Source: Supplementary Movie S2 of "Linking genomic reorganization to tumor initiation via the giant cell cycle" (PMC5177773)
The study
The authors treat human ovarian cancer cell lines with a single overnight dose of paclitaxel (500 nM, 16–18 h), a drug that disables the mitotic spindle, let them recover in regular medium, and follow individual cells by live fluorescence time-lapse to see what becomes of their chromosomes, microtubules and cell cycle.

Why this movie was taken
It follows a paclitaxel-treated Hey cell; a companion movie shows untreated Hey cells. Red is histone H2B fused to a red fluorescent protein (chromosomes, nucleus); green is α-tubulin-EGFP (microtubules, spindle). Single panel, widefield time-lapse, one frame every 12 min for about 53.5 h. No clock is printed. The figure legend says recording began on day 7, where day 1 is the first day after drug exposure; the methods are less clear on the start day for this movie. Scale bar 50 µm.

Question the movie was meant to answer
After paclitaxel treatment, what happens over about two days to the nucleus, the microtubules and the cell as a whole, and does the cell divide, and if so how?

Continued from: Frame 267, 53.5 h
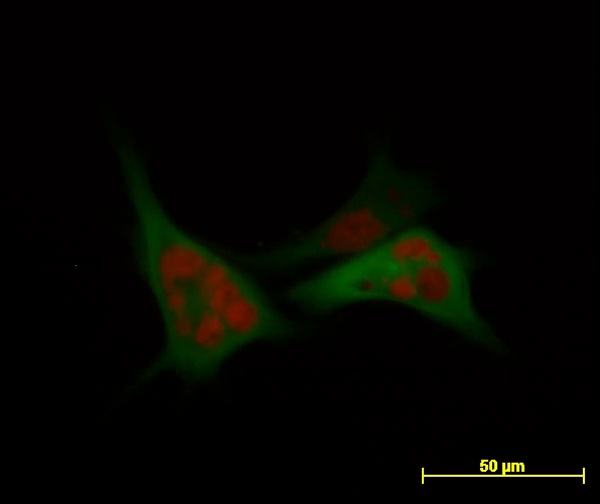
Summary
This Hey cell survived a paclitaxel pulse and then divided abnormally after a long interphase. Until about 36 h, its microtubules supported a branched, repeatedly reshaped cell, while its chromatin stayed in a single nucleus. That nucleus widened from about 235 to a peak near 425 µm² at 27.6 h, partly in one abrupt step as the cell spread at 11.7–12.1 h. Between 36 and 39.8 h it withdrew its arms, its nucleus shrank, its nucleoli faded, and it finally rounded up and condensed its chromosomes. Interphase microtubules gave way to a spindle with at least three poles, best seen at 41.6–41.8 h. Chromatin separated at about 42.0 h, probably in anaphase, and formed at least four unequal masses by 42.2 h. Several clefts from 43.2 h produced what looked like four bodies at 44.4 h, but one boundary was lost by 46.5 h, leaving three daughters. Nuclear envelopes probably reassembled around scattered chromosome groups, giving multiple nuclei or micronuclei. All three daughters respread and were alive at 53.5 h.

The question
The movie answers this clearly for the overall outcome and partly for the mechanism. The nucleus enlarges about 1.8-fold in outline, but flattening explains at least part of that and total H2B signal shows no doubling after 12 h, so the movie alone does not establish higher ploidy. The cell then divides, but not into two equal cells: a single nucleus becomes unequal chromatin masses on a multipolar spindle (41.6–42.2 h), several furrows form (43.2–45.1 h), and three multinucleated or micronucleated cells remain (50.3–53.5 h). Microtubules change from interphase arrays to a multipolar spindle and back. In the untreated companion movie, three followed Hey cells each divide into two daughters with one main nucleus. Those cells took about one hour (two cells) and nearly four hours (one cell) from rounding to anaphase, so the 2.2 h here is not clearly a checkpoint delay. Widefield blur hides the exact pole count, and full abscission is uncertain for one daughter. One cell cannot prove that paclitaxel caused this or show how common it is.

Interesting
First, the nucleus formed tubulin-filled notches. The one at 20.3 h appeared as the nucleus shifted and shrank within 24 minutes, suggesting a mechanical cause. The later ones, from 34.8 to 38.6 h, led into mitosis and resemble the tubulin-rich groove with two foci in an untreated cell before division, so centrosomes may have pressed on the envelope. Confidence is low to moderate. Labelled centrin and lamin, imaged in three dimensions, would test this and count the centrosomes.

Second, two bodies that seemed separate at 44.4–45.6 h became one cell by 46.5 h. Furrow regression could make the number of daughters smaller than the number of poles and create a multinucleated cell. Confidence is moderate, because the bodies overlapped. A membrane marker with labelled anillin or a midbody protein would distinguish failed cleavage from overlap.

Third, nuclei gather around a tubulin-containing centre in the multinucleated daughter and around a bright focus in the three-nucleus daughter. Shared centrosomes and dynein may hold them there, perhaps setting up another multipolar mitosis. The arrangement is clear, its cause a guess. Pericentrin staining, dynein inhibition and longer tracking would test this.

